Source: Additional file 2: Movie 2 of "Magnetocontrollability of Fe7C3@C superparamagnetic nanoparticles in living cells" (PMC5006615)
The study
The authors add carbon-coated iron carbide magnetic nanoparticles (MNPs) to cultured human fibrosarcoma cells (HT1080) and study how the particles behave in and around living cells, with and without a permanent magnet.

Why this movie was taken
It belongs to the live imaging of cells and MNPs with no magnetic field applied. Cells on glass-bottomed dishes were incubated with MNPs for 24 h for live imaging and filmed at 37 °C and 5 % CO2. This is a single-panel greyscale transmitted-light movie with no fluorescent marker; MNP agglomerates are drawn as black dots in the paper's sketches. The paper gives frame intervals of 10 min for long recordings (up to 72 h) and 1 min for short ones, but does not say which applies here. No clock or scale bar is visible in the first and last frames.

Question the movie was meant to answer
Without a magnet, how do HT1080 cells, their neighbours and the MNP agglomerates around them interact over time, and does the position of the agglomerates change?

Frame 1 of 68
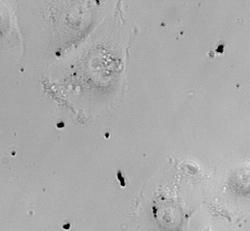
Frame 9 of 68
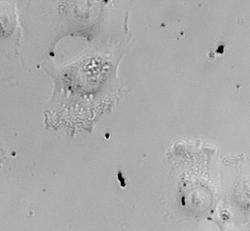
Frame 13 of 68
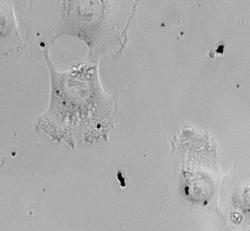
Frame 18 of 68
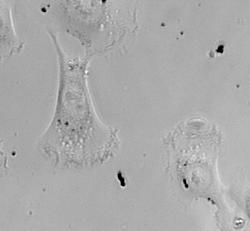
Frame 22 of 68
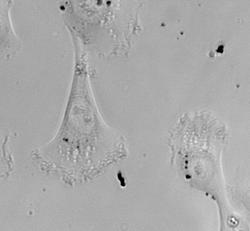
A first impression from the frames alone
One refractile cluster seems to pass from beside the nucleus to the rear and remain there as the granular fringe. Seen: a tight group of refractile bodies lies beside or over the nucleus at frames 1-8, at its rear border by 9-14, in the narrowing trunk and tail at 16-25, at the tip of the collapsed knot at 27-29, and as a fringe along or just outside the rear arc afterwards. The notes called the knot and fringe bunched membrane created by tail collapse. The contact sheets suggest the material existed at least 25 frames earlier and was carried rearward relative to the nucleus, while the small dark particles moved ahead of it. Inference: this is either debris or vesicles capped on the upper surface by rearward cortical flow, or a sorted vesicle population excluded from the front. The cell never visibly discards it, even when the tail breaks. New collapsed membrane could still add to it.

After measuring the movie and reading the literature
Granule cluster left behind nucleus enters the tail
In one crawling tumour cell, shiny granules lying over the nucleus end up in the tail as the nucleus moves on; granules also line the back edge after the tail snaps, but whether they are the same ones could not be shown.

A fibrosarcoma cell crawls away from its neighbour, draws out a tail, and the tail snaps between frames 26 and 27. The first reader proposed that the granules fringing the rear edge afterwards had lain over the nucleus since frame 1. The first half holds and the second is unproven. This is one of three crawling cells in the movie, and one snap.

Up to frame 26 the cluster is continuous: over the nucleus, at its rear border, in the trunk, in the tail. Matching to the next frame beats a search elsewhere in the same cell in 25 of 25 steps, and the stage does not drift. It is not driven far backward: on the glass it shifts about 13 px between frames 1 and 24 while the nucleus moves about 58 px. The nucleus overtakes it.

Across the snap the test fails. Matching goes to the wrong place at 26-27 and is near or below the control at several later steps. Bright spots number 2-6 in frames 1-15, 0-1 in frames 16-26 and 4 in frames 29-31. Defocus in a narrow tail could do this, but so could new membrane bunching at collapse. What persists is a granular fringe on the rear arc, to about frame 61. The sorting idea also weakens: a dark particle lies in the fringe, and dark particles sit at the tail tip of the right-hand cell.

Where is the material? Texture just beyond the tail margin is several times the mirrored control in 9 of 9 frames, 17-25. That favours material on the surface, though a cell bulge is possible. Three analogues in other cells agree: one refractile body apparently picked up from the glass and moved beside the nucleus, a ball riding at the tail in all 30 sampled frames of Movie 1, and a granular ball behind the nucleus in Fig. 5b that is absent from the electron microscope section of the same cell. I give surface material 55%, internal vesicles 20%, collapse-made fringe 15%. Depth, identity and flow coupling are untested.

All eight figures were opened. The paper pictures rear bodies (Figs 1, 5b) without comment and does not describe this passage. The nearest opened paper shows surface beads moving toward the nucleus in fibroblasts. What is left as new is modest: one cell in which a natural cluster is overtaken by the nucleus and enters the tail.

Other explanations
1. Internal vesicles excluded from the front, about 20%. For: compact cluster beside the nucleus, long retention. Against: texture beyond the outline in 9/9 frames; lamella vesicles stay ahead of the nucleus. A bulging tail would rescue it.
2. Fringe made mainly of membrane bunched at tail collapse (the earlier notes), unrelated to most of the first cluster, about 15%. For: bright-spot count 0-1 before and 4 after the snap; identity lost. Against: granules with dark spots are present in the tail up to frame 26 and the knot appears at the same tip.
3. MNP agglomerates out of focus, about 5%. For: cluster darkens in the narrow tail, a dark particle in the fringe. Against: mainly bright/dark pairs, unlike agglomerates in the same frames.
4. Tracking or display artefact, about 5%. Against: 25/25 steps above null, no drift.

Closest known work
Nearest: PMC5299216 (opened, passages). Beads bound to the lamellipodial surface of 3T3 fibroblasts move toward the nucleus with actin flow; its introduction states this for small surface-bound objects in general. Same: surface objects move back relative to the cell. Left as new: in one HT1080 cell, a natural granular cluster is overtaken by the nucleus and enters the tail.
PMC8043254 (opened, passages): retrograde flow and dorsal cables move the nucleus; no surface cargo.
PMC11906356 (opened, passages): blebbisomes are cut off and left behind at retraction; here a granular fringe stays with the cell.
PMC12849310 (abstract only): surface particles do not follow cortical flow in detached Dictyostelium, a caution.
PMC11473597 (abstract only): migrasomes form on retraction fibres.
Searches in checks found no report of this passage in HT1080 cells.

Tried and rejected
The centroid tracker failed at 27-29 (jump beyond its radius); those positions were read by eye. Template matching could not link granules across the snap. The claim in my first version that signal 'does not step up at the snap' is withdrawn as evidence against new material: edge-free spot counts are higher at 29-31 than at 16-26. The spot counter itself is weak on visible front vesicles. A granular ball at bottom right of Movie 2 (frames 6-33) lies between two cells and later breaks up, so not counted. A round granular body at frame 36 of Movie 4 could not be linked to the mass lost at 31-32.

